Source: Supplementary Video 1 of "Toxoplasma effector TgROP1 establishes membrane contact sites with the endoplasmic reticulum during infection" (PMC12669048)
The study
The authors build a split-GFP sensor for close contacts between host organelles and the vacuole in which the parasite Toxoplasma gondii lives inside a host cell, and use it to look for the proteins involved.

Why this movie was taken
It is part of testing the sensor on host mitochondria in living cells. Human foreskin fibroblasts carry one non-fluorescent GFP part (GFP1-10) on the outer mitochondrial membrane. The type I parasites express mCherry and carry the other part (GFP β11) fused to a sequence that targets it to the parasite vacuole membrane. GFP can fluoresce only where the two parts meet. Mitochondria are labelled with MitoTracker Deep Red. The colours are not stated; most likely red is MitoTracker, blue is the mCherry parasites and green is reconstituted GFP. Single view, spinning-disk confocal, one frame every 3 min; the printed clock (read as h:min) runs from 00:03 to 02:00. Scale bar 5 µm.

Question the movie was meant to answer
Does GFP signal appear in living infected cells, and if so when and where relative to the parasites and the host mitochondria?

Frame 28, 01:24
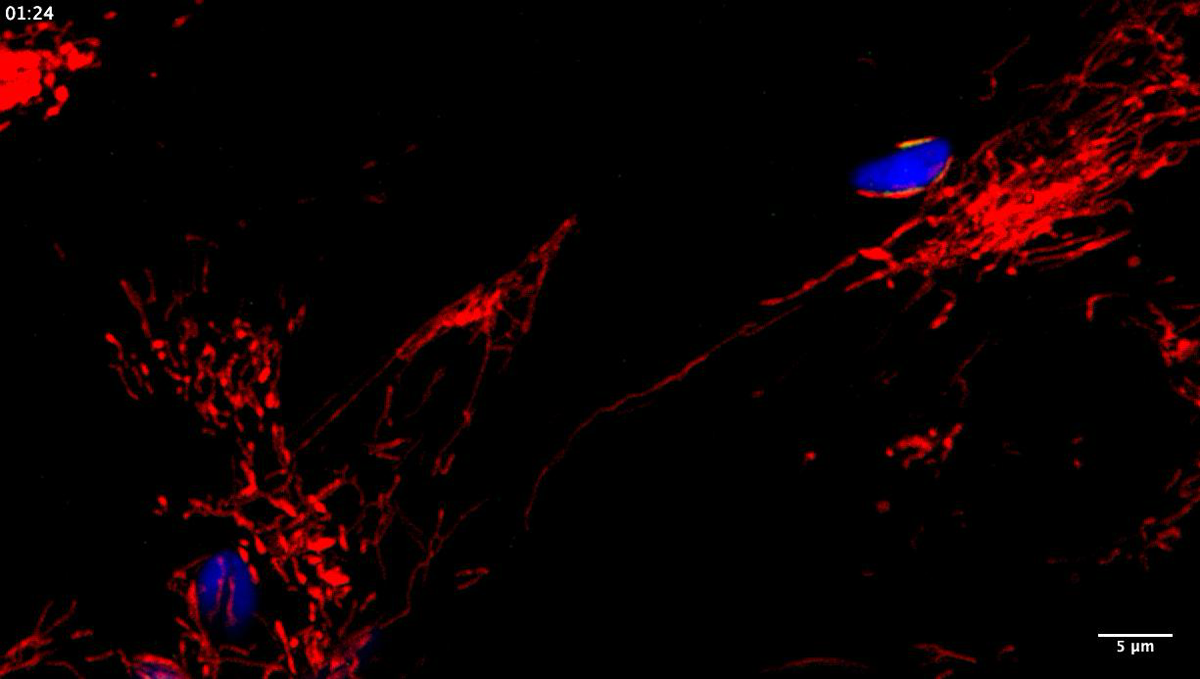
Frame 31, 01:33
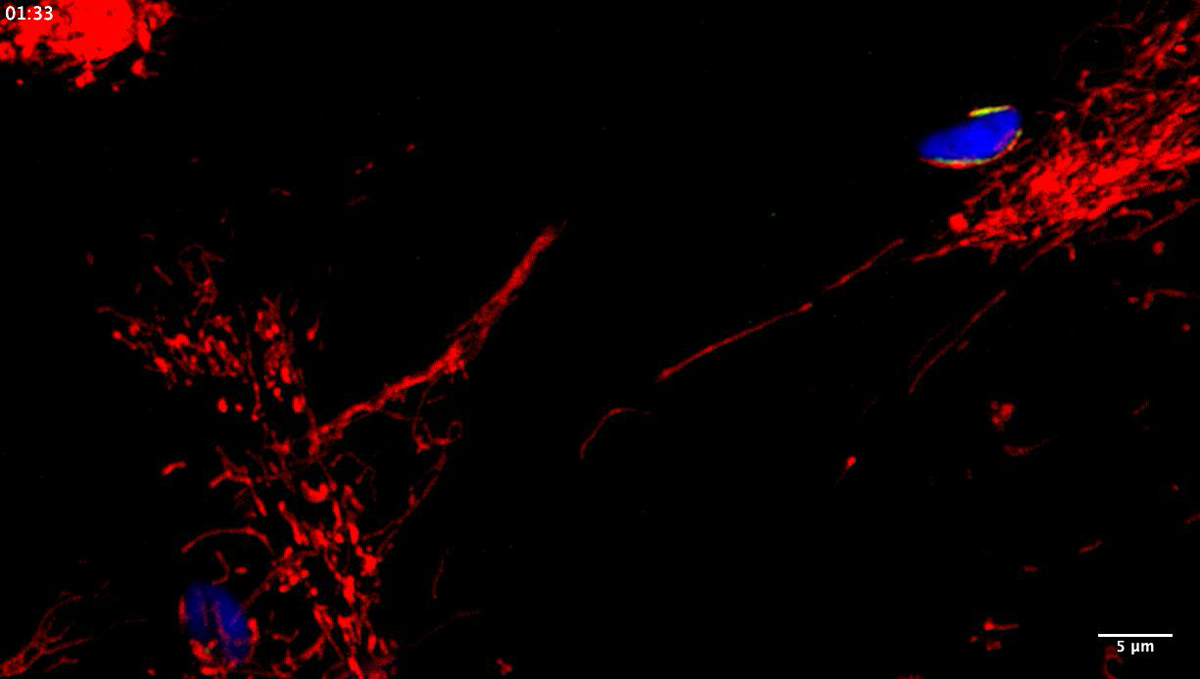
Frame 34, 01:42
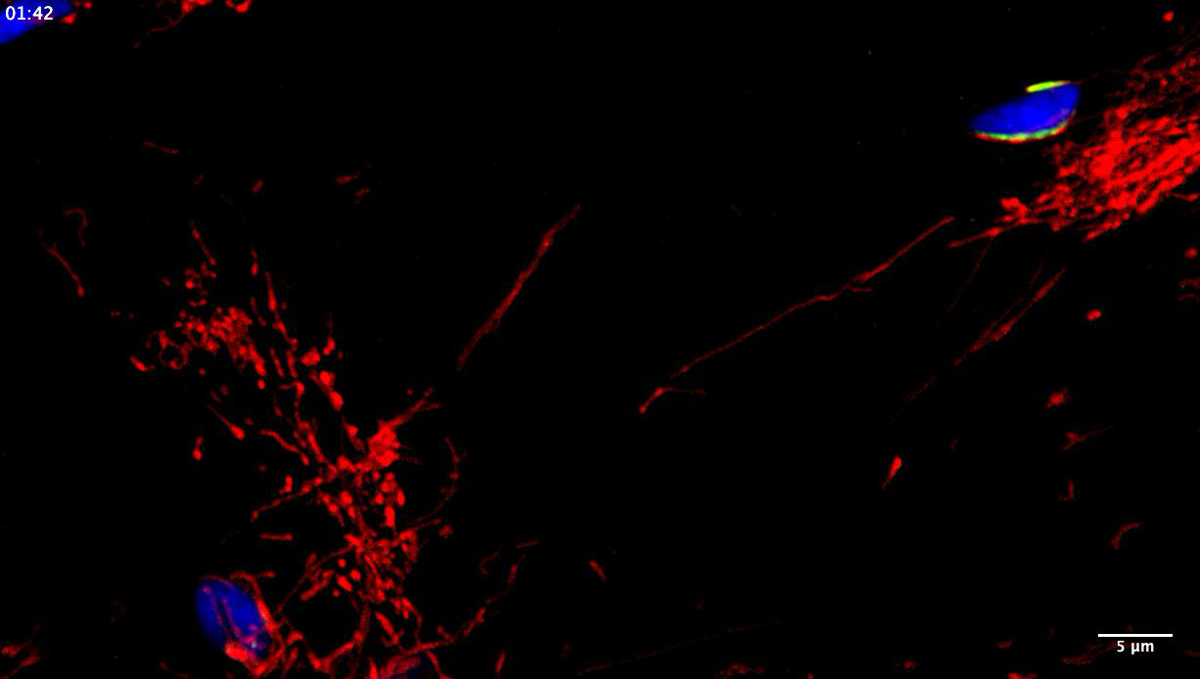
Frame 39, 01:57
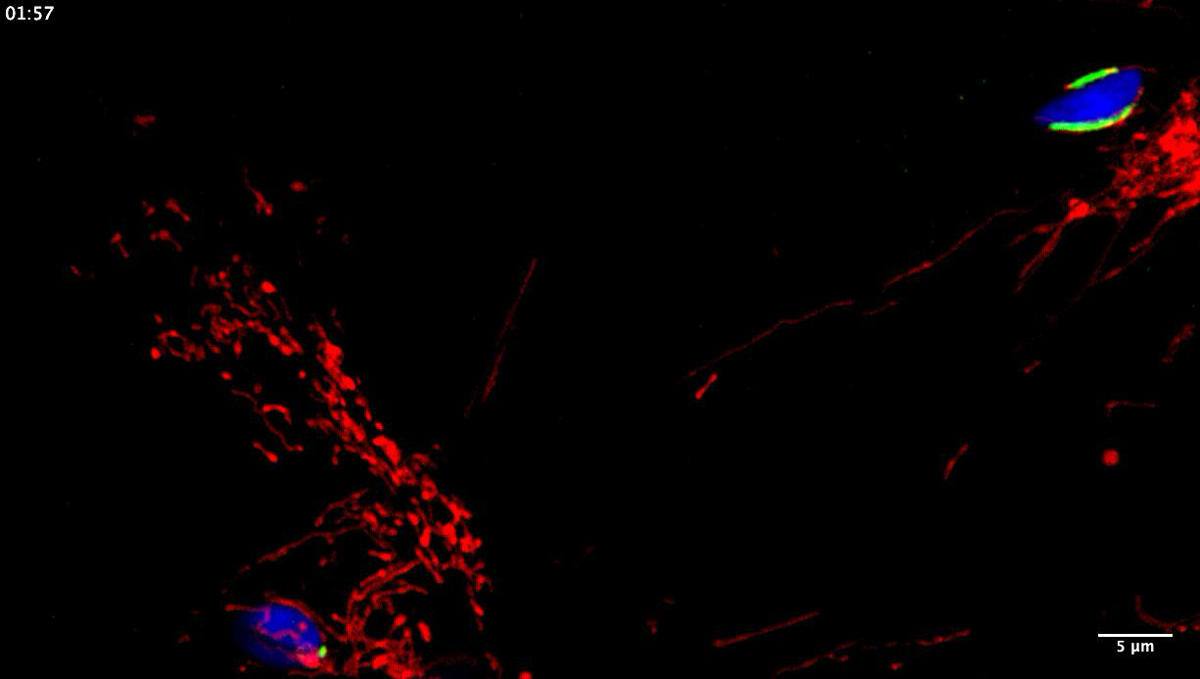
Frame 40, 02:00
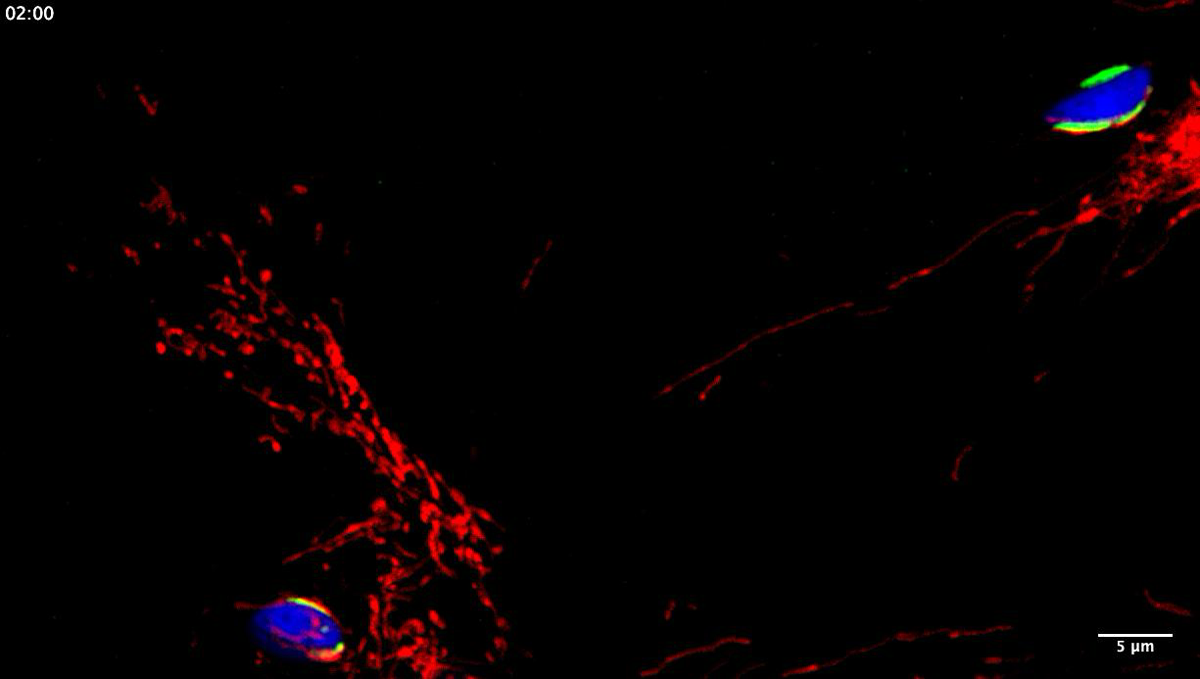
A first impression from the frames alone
The held mitochondrion loses matrix dye while its surface GFP grows. Seen: the outer strip carries strong MitoTracker and GFP together from about frame 27 to 34. From frame 35 it is almost GFP only, and MitoTracker is reduced to a thread and end beads, then nearly nothing. Over the same frames GFP brightens and lengthens, and the strip changes from a straight bar to a curve that follows the flank. The mesh-facing band and the mesh keep MitoTracker, so general bleaching does not explain it. Known: host mitochondria at this vacuole can shed outer-membrane structures lacking matrix proteins (PMC10732070, cited in the notes). Inference: matrix may have withdrawn from outer membrane that stays glued to the vacuole, or the captured piece depolarised. Caution: the mesh-facing GFP and the second parasite's mCherry also brighten near frame 35, so a refocus may contribute.

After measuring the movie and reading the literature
Captured mitochondrion loses dye while surface GFP stays
In one strip of host mitochondrion stuck to one Toxoplasma vacuole, the interior dye drops from the middle within one three-minute step while the surface GFP remains and grows; outer membrane left behind without its contents would explain this, but a tilt out of focus is not ruled out.

This rests on one strip, on one of two vacuoles in one movie. The tests that would decide its cause (z-stack, matrix protein, independent outer-membrane marker, untagged vacuole) cannot be run here, and the other movie has no mitochondrial label.

Two bands of host mitochondrion lie on the first vacuole, one facing the perinuclear mesh and one on the outer flank. On the outer flank MitoTracker comes first, GFP rises from about frame 23, and both are strong in frames 29-34.

Seen: in the strip's middle half, peak MitoTracker is 221 (194-242) in frames 23-34 and 49 (24-67) in frames 35-40, while GFP in the later frames is 201-255. The step from 34 to 35 keeps 0.21 of the red. In 102 changes measured the same way in the mesh-facing band, the lowest ratio is 0.47. The mesh keeps its dye and yellow pixels persist in that band, so general bleaching and green hiding red do not explain it. The GFP strip lengthens from about 2.7 to 3.6 um.

Red remains at the ends, with a thread and a tail, until nearly all is gone at frame 40. This is only partial redistribution: total red falls from 184 to 110 at the step, with no gain at the ends then, and averages 74% over frames 35-39. Two of six neighbouring segments also dim to about two thirds. The apparent lift of the strip from the parasite is small and depends on the edge chosen.

Best reading, inferred: outer membrane stayed on the vacuole while matrix left or shrank, about 42%. Mitochondria at this vacuole are known to shed matrix-free outer-membrane structures, SPOTs. Close behind is a tilt out of focus, about 33%: the shape changes and GFP dips at the same frame, and red partly returns at 37 and 39. Against it, larger earlier focus swings, judged on the other parasite, left the red, and this parasite's outline and outer edge are steady. Division with GFP left behind, and depolarisation, remain possible. What role the GFP tether plays is untested.

The paper prints the event without remark: in Fig. 2c the upper strip goes red, yellow, green while arrowheads mark the lower band. The text read treats the irreversible sensor only as to whether it forces contacts. Fig. 5 and Extended Data Figs 1-4 do not measure it.

What may be new is the order and speed in this single strip. The original SPOT paper, which I could not open, may already show it.

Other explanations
A. The dye-filled middle tilted or moved out of the focal plane, about 33%. For: strip shape and position change and GFP dips at frame 35; red is lost in the middle without appearing at the ends in that step; red partly returns at 37 and 39; second-parasite mCherry 91 to 106 and left-field sharpness 0.285 to 0.302 shift then; outer red correlated 0.60 with that focus proxy before the event. Against: earlier proxy swings 94-56-91 left red at 194-228; the first parasite's outer mCherry edge is steady (19.5-20.5 px, frames 34-40) and its outline matches at 0.99; the loss lasts six frames. The proxy is another parasite at another depth, so this is a weak exclusion.
B. Division or sliding away, leaving GFP pulled out onto the vacuole membrane, about 14%. For: two end pieces, then a tail apart from the strip. Against: both GFP halves are membrane-anchored and the strip keeps lengthening.
C. Depolarisation with dye loss, about 8%. For: total red falls to 60%, and to 45 of 184 at frame 40. Against: the ends stay bright in frames 36-39.
D. Bleaching or display effect, about 3%. Against: the mesh and most of the neighbouring band keep dye, yellow persists.

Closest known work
Nearest opened: PMC10732070, a review stating that mitochondria touching the Toxoplasma vacuole shed SPOTs, enriched in outer-membrane but not inner-membrane or matrix proteins, needing MAF1 and TOM70. Same place and composition. Left as possibly new: in one strip, GFP contact first and dye loss second, with the drop in one 3-min interval. The primary paper (Li et al., Science 2022) was not found in the searches and may already show the live sequence.
PMC5472732 (opened): inner compartment constricts reversibly, independently of the outer membrane, in neurons; different cell and cause.
PMC11677533 (opened): live MitoTracker movement to the vacuole; no such loss found by the searches.
PMC4004538 (opened): MAF1-dependent association with MitoTracker in fixed cells.
PMC4713473 (abstract only): plant outer-membrane protrusions without matrix marker. PMC7714769 (abstract only): early split-GFP probes induced artificial connections.

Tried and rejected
Global bleaching: rejected. Green hiding red: rejected, yellow persists. Repeated frames: minimum frame difference 3.13. Ordinary frame-to-frame fluctuation: 0 of 102 neighbouring-band changes as large. Focus step: weakened, not excluded. Full redistribution of dye to the ends: not supported, total red 74% on average in frames 35-39; my earlier wording was too strong. Large lift from the parasite: dropped, threshold-dependent. Second vacuole as a repeat: not counted. Single plane or projection: could not be settled.

